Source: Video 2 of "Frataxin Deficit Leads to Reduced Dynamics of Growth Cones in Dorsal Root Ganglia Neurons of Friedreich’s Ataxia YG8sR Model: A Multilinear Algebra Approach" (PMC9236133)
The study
The authors culture dorsal root ganglion (sensory) neurons from adult mice and compare growth cones, the motile structures at the tips of axons and neurites, between control Y47R mice and YG8sR mice, which are deficient in the mitochondrial protein frataxin. They measure growth cone shape, track the growth cone base and analyse the outline over time with computational methods.

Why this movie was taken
It is one of three example movies of control growth cones, here from the second Y47R mouse, 2 months old. Y47R mice lack mouse frataxin but carry a human frataxin transgene with 9 GAA repeats. Neurons were grown for about 12-14 h on laminin-coated glass with NGF and GDNF. Single panel, phase contrast, no fluorescent marker, 40x dry objective, one image every 30 s for 1 h (121 frames). No clock, labels or scale bar are visible in the supplied frames. The paper describes a growth cone as having a broad, flattened lamellipodium and thin filopodia.

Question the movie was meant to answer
How do the shape, position and direction of a control growth cone behave over one hour?

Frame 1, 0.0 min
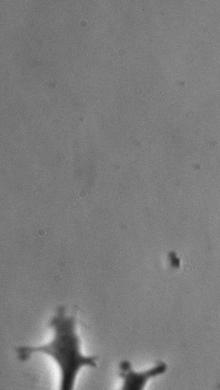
A regenerating adult sensory neuron is exploring laminin with the growth cone at the end of its neurite, and a second growth cone or branch lies beside it; whether both belong to one cell cannot be seen. From other work, a growth cone has a microtubule-rich central domain, which receives organelles and membrane from the shaft, and a peripheral domain of actin, meshed in lamellipodia and bundled in filopodia. Actin assembles at the edge while myosin II helps drive it rearward; integrins gripping laminin turn that flow into traction, and microtubules then consolidate the advance. NGF and GDNF support this growth. Here frataxin, needed for mitochondrial iron-sulphur cluster assembly, comes from the human transgene, so the hour gives the control baseline for shape, position and direction.

The main growth cone is polarised but not fanned out: its thick, phase-dense core tapers forward into a paler, thinner front with a short finger-like tip, while two side processes reach out, one ending in a knob that is probably an adhesion site or a small branch tip. The neighbour is forked, with blunt ends. Open substrate lies ahead, but one frame cannot show whether either is advancing, and the phase halo may hide very thin lamellipodium.

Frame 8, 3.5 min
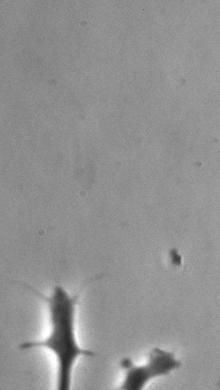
The main growth cone is advancing by trial protrusion followed by filling. Its front first pushes out a thin, pale finger, which by 2.5 min has bent into a dense hook and by 3.0 min has shortened to a knob. Probably the finger gripped the laminin poorly, so it lifted or folded as actin flowed rearward, though simple sideways bending is possible. The dense core nonetheless moves forward into the formerly pale front, giving a longer, pointed cone by 3.5 min; in other growth cones, microtubules and organelles make this advance.

Two long, thin filopodia appear ahead, splayed to either side, so the cone samples both flanks while heading straight on. The lateral processes stay almost in place as the front leaves them behind, consistent with lasting adhesions, and the knobbed one thins, perhaps returning cytoplasm to the core.

The neighbour's longer fork spreads from a blunt stub into a ruffled fan, while its other knob barely changes, so protrusion is switched on locally.

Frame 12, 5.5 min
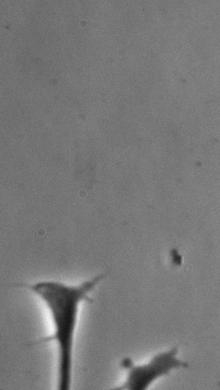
The main growth cone has switched from pointed advance to spreading, using its two front filopodia as scaffolds. Both thicken at their bases by 4.0 min, then cytoplasm fills the angles between them and the blunt central tip. By 5.5 min that tip has merged into a broad, triangular fan, with barely any forward gain. Branched actin probably assembles between the filopodial bundles to form this veil. The fan's left side is paler, so probably thinner, behind a dense, curved rim that could be a ruffle or a contractile actin bundle. A swelling on the right filopodium at 5.0 min is probably cytoplasm or membrane moving along it.

Behind the fan, the old wide base narrows to shaft calibre, as when actomyosin contraction consolidates a neurite. The right lateral process is gone by 5.0 min and the left loses its knob and fades, so these adhesions were less lasting than I suggested.

The neighbour's fan sharpens into two spikes, while its knob persists.

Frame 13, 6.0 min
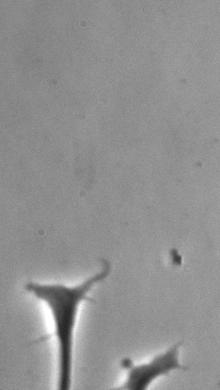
The main growth cone is now putting its growth into two opposite corners rather than straight ahead, so the fan is becoming a lopsided Y while its centre stays in place. On the left, the corner pushes outward as a blunt, dense-tipped arm, and the long filopodium beyond it is no longer visible. The filopodium was probably withdrawn or engulfed as cytoplasm moved out along it, though it may simply be too thin to see. The fan's dark rim and pale interior have merged into this arm, so the rim was more likely a passing ruffle than a stable contractile bundle.

The right filopodium is longer and thicker, and its end curls forward. The earlier front finger also hooked before shortening, so this tip may likewise be weakly attached; growth or sideways bending could also produce the curl. With both arms probably pulling on the core, direction remains undecided.

The neighbour keeps its two spikes and its knob.

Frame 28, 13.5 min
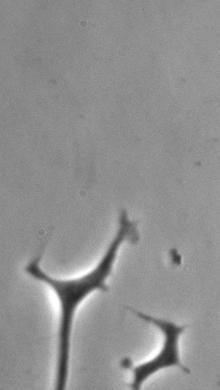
The main growth cone has split its advance between two competing arms, and the right one is now taking the lead. By 7.0 min its curled filopodium has given way to a swollen, spindle-shaped extension, so the curl did not lead to collapse of the arm. After little net gain until about 10 min, the arm sends a thin filopodium ahead, thickens behind it and ends in a small forked veil: a miniature growth cone repeating the probe-and-fill cycle. Microtubules and organelles have probably entered this arm.

The left arm turns forward and extends a filopodium, but gains little length, and its neck thins by 13.5 min. The edge between the arms becomes a smooth concave arc, as expected of a contractile cortex held between two adhesions. The core has shifted slightly toward the right arm, so a turn is likely, though branching remains possible. The left shaft process persists as a faint thread, so I dismissed its adhesion too soon.

The neighbour bends one spike into a thick arm whose filopodium points toward the main cone without contact.

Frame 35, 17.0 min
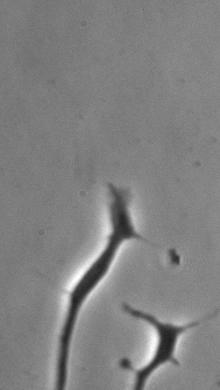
The main growth cone has settled its contest by dropping the left arm, so the split ends as a turn rather than a branch. That arm narrows at its neck but holds until 15.0 min; by 16.0 min its dense tip has gone, leaving a short spike and thin thread. This abrupt loss suggests its adhesions failed under tension, with actomyosin pulling its cytoplasm back, and the thread is probably a retraction fibre. The old fork then straightens toward the right arm, as expected once the opposing pull is gone.

The right arm becomes the new growth cone. Its tip extends, and a dense, triangular body builds behind a pale, ragged front by 17.0 min, probably as organelles and microtubules move in. The old core becomes a thick shaft segment. A side filopodium probes rightward, yet the front points forward again, so the sideways step has not fixed its heading.

The neighbour's filopodium toward the main cone thickens without contact, while another extends to the opposite side.

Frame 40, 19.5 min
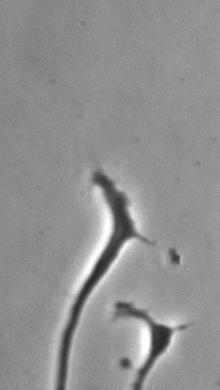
The main growth cone is pulling its new course straight while its front swings left of the shaft's line. The pale front condenses into a dense diagonal edge by 17.5 min, probably a ruffle lifting off the laminin. From 18.0 min, a thick tip pushes forward and left, filling with cytoplasm, while the cone's base barely moves. Behind it, the old core thins and its kink smooths into a curve. The shaft shifts away from the left thread, which fades, as expected if that adhesion yielded to tension. The right filopodium stays short but thickens, so some grip may remain there.

The neighbour is turning toward the main neurite, still without contact. Its left filopodium swells into a ruffled, forked tip, while the opposite filopodium shortens and the small rear spike disappears. The body shifts left, consistent with traction shifting to that arm. The knob stays put as its link disappears, so it is no longer clearly part of the neighbour, and may be a left-behind fragment or debris.

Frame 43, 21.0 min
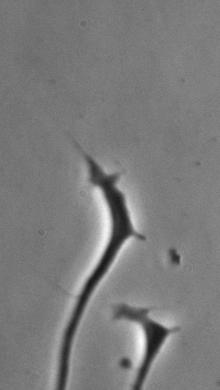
The main growth cone is reinforcing its leftward swing with a new filopodium, in another round of probe-then-fill. Its blunt tip sharpens by 20.5 min, and by 21.0 min a long, thin filopodium reaches forward and left, probably built by actin bundles polymerising at their tips. Small veils and a rightward spike form at its base, but the dense core hardly moves, so this is exploration rather than consolidated advance. The right filopodium shortens toward its fixed base, so I probably overrated its grip. The left shaft thread is visible again, meeting the shaft at a slight angle, so its adhesion had not simply yielded as I suggested and may still carry some tension.

The neighbour widens its left arm without getting closer to the main neurite. Dense lobes at the tip shift and a small side spike merges into a broader, paler veil, probably ruffles settling into flattened lamellipodium, though focus could contribute. Its opposite filopodium shortens and its body edges left, supporting a continuing shift of traction to that arm.

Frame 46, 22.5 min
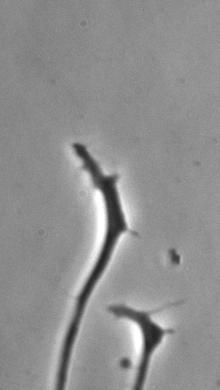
The main growth cone is turning its leftward probe into a thicker arm, while tension pulls the shaft's curve straighter behind it. The filopodium's thin end disappears as cytoplasm fills its base, leaving by 22.0 min a stout finger with a dense, blunt tip. Almost no forward reach is gained after that. The filopodium was probably part withdrawn and part engulfed. The dense tip could mark arriving cytoplasm or a fold lifting off the laminin, as before the first finger shortened.

The bend behind the cone shifts left. The right filopodium's end stays put until 22.0 min while its base moves away, stretching it thin, then comes inward by 22.5 min. I therefore underrated its grip: it held under load before probably slipping.

The neighbour's veil condenses into a narrower arm that inches toward the main neurite, still without contact. By 22.0 min it also sends a long filopodium from the arm's base to the opposite side, so its sampling remains bidirectional.

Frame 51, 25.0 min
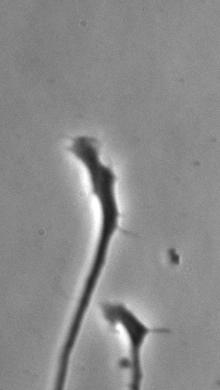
The main growth cone is rebuilding a spreading front on its leftward arm while tension straightens the neurite behind it. The dense tip swells into a knob by 23.5 min, then opens into a ragged, partly pale fan with short spikes by 25.0 min. This favours arriving cytoplasm over a lifted fold. The arm thickens but gains little reach, so this is mainly filling and spreading.

Both shaft bends flatten: the upper one moves left, while the lower one moves right, away from the left thread. Axial tension would produce these opposite shifts, with the thread apparently lengthening as its grip is pulled. The right filopodium's end stays put as its base moves away, so any slip I proposed was brief and it still holds.

The neighbour withdraws its long upper filopodium by 24.0 min and broadens its arm into a ruffled fan. Its body moves left, stretching the anchored right filopodium. The gap to the main neurite narrows from both sides, still without visible contact.

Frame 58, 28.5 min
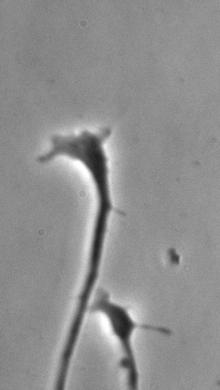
The main growth cone is consolidating its base while spreading its front sideways. Its wide rear narrows to shaft calibre and its dense core gathers just behind the fan, probably as actomyosin squeezes the neck and microtubules hold the new segment. The leading edge gains little ground. Instead, the fan widens leftward, its left tip bends back by 27.5 min then reaches outward as a finger, and an opposite spike appears by 28.5 min, reopening the choice of direction.

The old right filopodium fades after 25.5 min, so its long-held grip has probably gone; the spike still visible is a newer one further forward. The shaft there moves left and straightens, as expected under tension.

The neighbour ruffles, then sends a short filopodium and pale veil toward the main shaft, apparently touching it by 28.5 min, although the halo makes contact uncertain. The veil spreads along the shaft without collapse so far. The opposite filopodium's end holds as the body pulls away, while the neighbour's shaft swings against the stationary knob.

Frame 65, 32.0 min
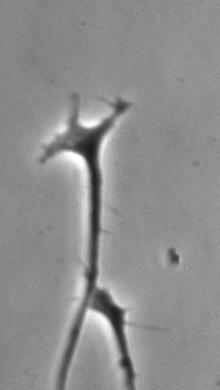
The main growth cone is redirecting its protrusion from the left fan to new forward prongs, reopening the contest it settled earlier. Its right corner sends out a thin filopodium by 29.0 min, which holds until 30.0 min, then becomes a thick arm with a dense, hooked tip by 31.0 min. That tip then branches, as when cytoplasm follows a firmly attached filopodium. A middle spike lengthens into a straight finger, while the left tip stays put and its fan narrows, so material may be shifting to the newer arms. The core gains little ground.

The upper shaft swings left and straightens, drawing its right filopodium thin while that end largely holds.

The neighbour presses its blunt front against the main shaft without collapsing, making contact more convincing. The shaft's bend here had begun to form before contact, as its upper part swung left, and now grows from about 6 to 13 degrees while the shaft shifts slightly right at the junction. The neighbour is therefore probably adhering, by holding the shaft in place or pulling it, though a laminin grip could hold it too. Fine threads opposite may be shaft retraction fibres or the neighbour's filopodia crossing over. The neighbour's opposite filopodium thins but stays anchored.

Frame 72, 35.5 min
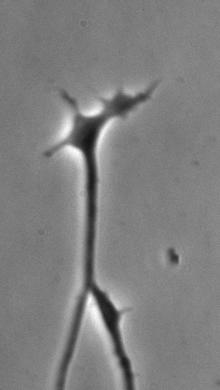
The main growth cone is committing more of its growth to the right arm while its left side gives up area. The right arm's dense tip broadens by 33.0 min, then sends out a thick finger that hooks briefly at 34.5 min before the arm fills into a ragged, swollen body with a pointed filopodium ahead. This hook did not lead to collapse, so the arm probably grips laminin well and receives organelles and microtubules. The left fan collapses to a thin spike whose end hardly moves, as when its veil is withdrawn but the tip stays attached. The middle finger leans left, so the contest is not fully over. The core gathers and edges forward.

The upper shaft moves slightly left as its right-hand threads fade, probably losing their grip. It still bends at the neighbour, whose blunt front tapers into a taut spindle after its opposite filopodium disappears by 34.0 min. The process crossing to the far side of the shaft thickens until 34.0 min and is gone by 34.5 min, as the neighbour's front narrows, so it probably belonged to the neighbour. All this strengthens the case for adhesion and pulling between them.

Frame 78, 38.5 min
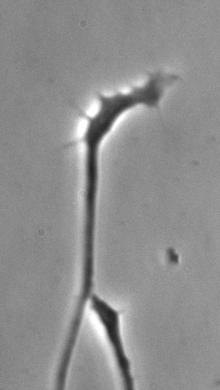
The main growth cone has ended the contest by turning into its right arm, this time by gradual transfer rather than the abrupt collapse that ended the first split. The left spike loses its knobbed end by 36.5 min and the middle finger narrows from its base, leaving faint threads, probably retraction fibres. As these arms shrink, the dense core shifts into the right arm, which thickens into a continuous curve, probably as microtubules and organelles enter and actomyosin draws in the abandoned side.

The arm's tip gains only modest reach. It bends into a dense hook by 37.5 min, then opens into a pale, spiked veil with a long, thin filopodium angled backward. As with the recent hooks, this one was a ruffle or fold that led to spreading, not failure.

The neighbour loses its side spike and shortens as its contact narrows and moves rearward along the main shaft. The shaft's bend moves with it, which supports a mechanical link, though the adhesion is probably slipping or peeling.

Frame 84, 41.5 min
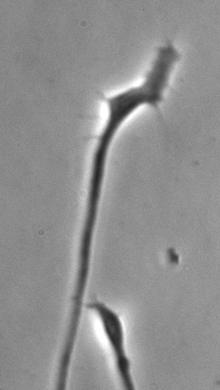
The main growth cone is swinging its heading forward again, so its rightward step has shifted its path without fixing its direction. The pale sideways veil folds into a dense ruffle by 39.0 min. A forward spike emerges by 40.0 min, then widens into a thick but still fairly pale, blunt arm, probably as branched actin fills around it and cytoplasm enters. The backward filopodium persists at the new elbow, perhaps anchoring the turn. Behind it, the core is drawn into a triangle with smooth concave sides and a sharp left corner, as expected of contractile cortex held between adhesions; the rear narrows toward shaft calibre.

The neighbour's narrowed contact peels away around 40.0 min, leaving at most a thin tether. The upper shaft is already swinging right toward the cone before the release, so rising tension probably helped to peel it. The kink then relaxes leftward, from about 12 degrees at 40.0 min to 7 degrees by 41.5 min. This release strongly supports adhesion having held the bend, with axial tension now straightening the neurite.

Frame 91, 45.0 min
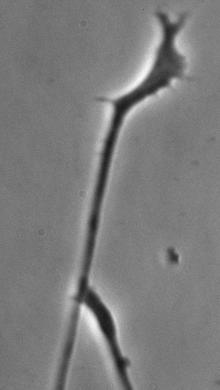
The main growth cone is consolidating its forward swing, moving its dense core out of the old triangle and into the new arm. The pale arm darkens and thickens by 43.0 min while its tip keeps advancing, ending in a two-pronged fork by 45.0 min; microtubules and organelles have probably entered. The triangle narrows toward shaft calibre, and its left corner shifts right, trailing a filopodium whose end holds from about 43.0 min. That grip probably keeps the corner sharp while tension swings the upper shaft right. The backward filopodium shortens to a stub by 44.0 min and the elbow smooths as short spikes line its outer side, so that filopodium was not the lasting anchor I suggested.

The neighbour re-engages the main shaft: its thin tether gives way to a blunt, dense tip that presses on the shaft from 42.5 min, then spreads slightly along it. The shaft does not regain its kink, however. The bend keeps falling to only 2-3 degrees by 45.0 min as the shaft above the contact shifts right, so the renewed contact seems to carry little load and the cone's pull probably explains most of the shift.

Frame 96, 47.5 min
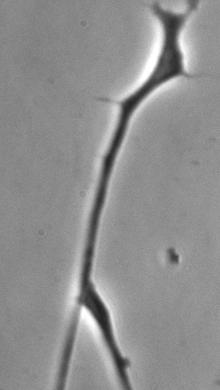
The main growth cone is spreading its forward fork into a wider front and consolidating the elbow behind it. The two prongs advance and diverge until their ends reach the edge of the view, with a dense knob on the right one by 47.0 min, so a new contest may be starting. At the elbow, the short outer spikes are withdrawn one by one and the edge becomes a smooth concave arc. One filopodium remains, drawing that corner into a point, as expected where contractile cortex pulls against a surviving adhesion.

The trailing left corner keeps moving right while its filopodium's end holds and its exposed length grows, supporting a lasting grip. The upper shaft also swings right, but a slight kink appears partway down beside a faint thread, probably a small shaft adhesion resisting the pull.

The neighbour stays pressed to the main shaft and its front broadens along it. A fine process opposite the contact lengthens by 45.5 min and shortens from 47.0 min, probably the neighbour's filopodium probing across, though it could belong to the shaft.

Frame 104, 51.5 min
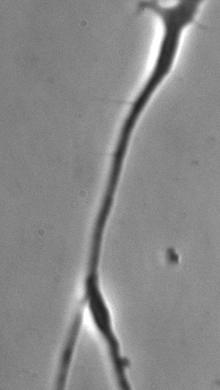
The main growth cone is turning its former elbow into neurite shaft while its front keeps spreading. The elbow's last filopodium shortens to a stub by 49.0 min and is barely visible by 51.5 min. As that grip fades, the corner flattens and the triangular body narrows, as expected if actomyosin draws in the sides around bundled microtubules. Dense cytoplasm now gathers at the fork, where both arms persist: the left one reaches sideways with a knobbed tip, while the thicker right one leaves the view and carries a new side filopodium at its base from 49.5 min, so the contest remains open.

The upper shaft swings rightward and its left corner smooths. The side filopodium has become a faint, longer thread whose end seems to hold, so it probably still grips but bears too little load to keep the corner sharp.

The neighbour remains pressed to the main shaft. Their junction shifts right with the upper shaft, while the lower shaft barely moves, so a slight bend returns, rising from about 3 to 6 degrees; the contact may be taking a small part of the cone's pull. The shaft looks thin and pale just below, though the halo may exaggerate this.

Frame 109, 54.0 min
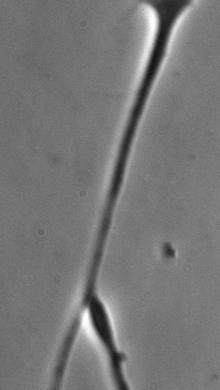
The main neurite is pulling itself almost straight, turning the former elbow into taut shaft. The elbow shifts left while the shaft midway to the neighbour shifts right by almost a shaft width, so most of the S-curve disappears by 53.0 min. Opposite shifts like these are expected from axial tension, and they remain after allowing for a field shift of about half a shaft width. The neck behind the fork also narrows, probably as actomyosin compacts it around bundled microtubules. The shaft's left thread persists until at least 53.5 min without holding a kink, which fits my reading that it bears little load.

The neighbour's contact retreats steadily rearward along the main shaft from about 52 min, and its blunt front tapers. The shaft's slight bend softens as it does so. The elbow starts straightening first, so rising tension probably peels or slides this adhesion, as tension unzips paired axons in olfactory cultures (PMC5478281), although the neighbour could be withdrawing its own front.

The gap between the fork's arms narrows before leaving the view, and the right arm's side filopodium is gone by 53.5 min. The angle behind the left arm moves only a little forward on the substrate, so the field shift accounts for most of the fork's disappearance and the contest's outcome cannot be judged.

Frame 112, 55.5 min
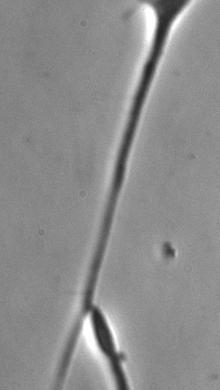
The neighbour is still drawing its front away from the main shaft, in a continuing retreat rather than a single slip, while that shaft has almost stopped straightening. Its contact moves rearward throughout, most clearly between 54.5 and 55.0 min, and narrows to a short, pale neck by 55.5 min. Its dense, spindle-shaped cytoplasm moves back too, while the side knob just behind stays put. This gives more weight to active withdrawal than my last note did, probably by actomyosin contraction, although tension in the main shaft could still help peel the contact. A slight bend remains at the junction, so some grip probably persists. The faint thread opposite stays just ahead of the sliding contact and may be a residual filopodium or retraction fibre.

The former elbow and mid-shaft now move only slightly, and a bend of about 5 degrees remains higher up, as expected once most of the slack has been taken up. The neighbour's retreat continuing after the shaft has settled also favours active withdrawal. The fork gains no clear ground in view. The left arm's faint, downturned end, traceable since the start of this interval, darkens by 55.5 min, so that arm has not fully withdrawn.

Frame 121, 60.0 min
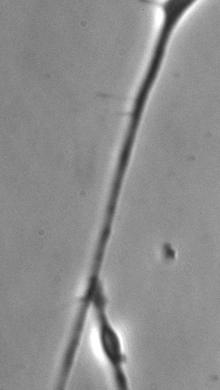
The neighbour reverses its withdrawal and re-engages the main shaft. It makes little change until 57.0 min, then pushes out a dense tip that curls away from the shaft by 58.0 min, when contact is minimal and the shaft's slight bend there disappears. By 58.5 min the tip has pressed onto the shaft, and it then spreads forward along it, with a short spike on the far side. Meanwhile the neck thins and the body behind shortens into a pale-centred spindle, before both lengthen again by 60.0 min. Actin-driven protrusion probably resumed while cytoplasm lagged behind. The withdrawal I favoured was therefore only temporary.

The main shaft keeps a bend of about 5-7 degrees higher up, where two faint left-hand threads become clear as the fork end shifts right. One lies where the trailing corner's filopodium gripped the laminin earlier, so that adhesion has probably lasted. Straightening therefore stays incomplete. The left arm's downturned end fades by 57.0 min and only a thin process remains at the edge of the view by 60.0 min, so the right arm may be taking over, but the contest ends unresolved out of view. Over the hour, this control cone advanced by repeated splitting, turning and consolidation rather than along a fixed heading.

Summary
The main growth cone advanced by probing, filling and choosing between arms, and its rear became neurite shaft. Actin-driven protrusion, laminin grip, actomyosin contraction and microtubule entry probably drove this cycle, but phase contrast shows only the shape changes. The cone began pointed, spread into a triangle by 5.5 min and split into two arms from 6 min. Abrupt loss of the left arm at 15-16 min turned it right. It then swung left, fanning sideways by 28.5 min. New prongs from 29 min reopened the choice, and growth had shifted into the right arm by 38.5 min. A forward arm forked by 45 min, and the fork had largely left the view by 54 min, mostly because the field shifted. Behind it, the shaft repeatedly straightened, consistent with axial tension, while side threads probably resisted. The neighbour apparently touched this shaft at 28.5 min, largely released it around 40 min and re-engaged from 42.5 min. It drew back from about 52 min, nearly lost contact at 58 min and pressed on again by 60 min.

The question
The movie answers partly. Shape never settled: pointed, triangular, Y-shaped, fanned and forked forms alternated (0, 5.5, 13.5, 28.5 and 45 min). Position advanced strongly but unevenly, in surges separated by stretches with little forward gain (about 3.5-5.5, 6-10 and 22-30 min). Direction wandered: right at 17 min, left by 28.5 min, right by 38.5 min, then forward by 45 min, leaving a net course forward and somewhat right. The last fork's outcome and final front are out of view, there is no scale bar for speed, and contact affects the neighbour. Another control in this set also splits and abruptly drops an arm, whereas the remaining one keeps a single broad front, so controls vary. One main cone cannot define normal behaviour or show what frataxin loss changes.

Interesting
First, the neighbour pressed on the main shaft without lasting collapse. The shaft's bend began just before contact, grew from about 6 degrees at 28.5 min to 17 at 37.5 min, then fell to 5 within about 2 min of release at 40 min; renewed contact brought back at most 6 degrees. This suggests adhesive coupling that holds against the shaft's tension, as in olfactory axons, where adhesion and tension compete (PMC5478281). I am fairly confident of coupling in the first contact, less of early bundling; laser-cutting the neighbour should relax the bend, and blocking L1 or NCAM would test the adhesion.

Second, the two splits resolved differently: sudden arm loss at 15-16 min, but gradual transfer by 38.5 min. Adhesion failure and microtubule commitment may be separate routes. This is tentative; image paxillin and EB3 together, and vary laminin density.

Third, the shaft moved sideways well behind the cone, while thin threads stayed attached. Tension may therefore displace a tracked growth cone base without advance or steering. The movement is clear, its cause only probable; test it with laser-cut threads and traction-force imaging, and compare base with front displacement. Myosin block alone may not suffice, since blebbistatin did not visibly change tension in olfactory axons (PMC5478281).

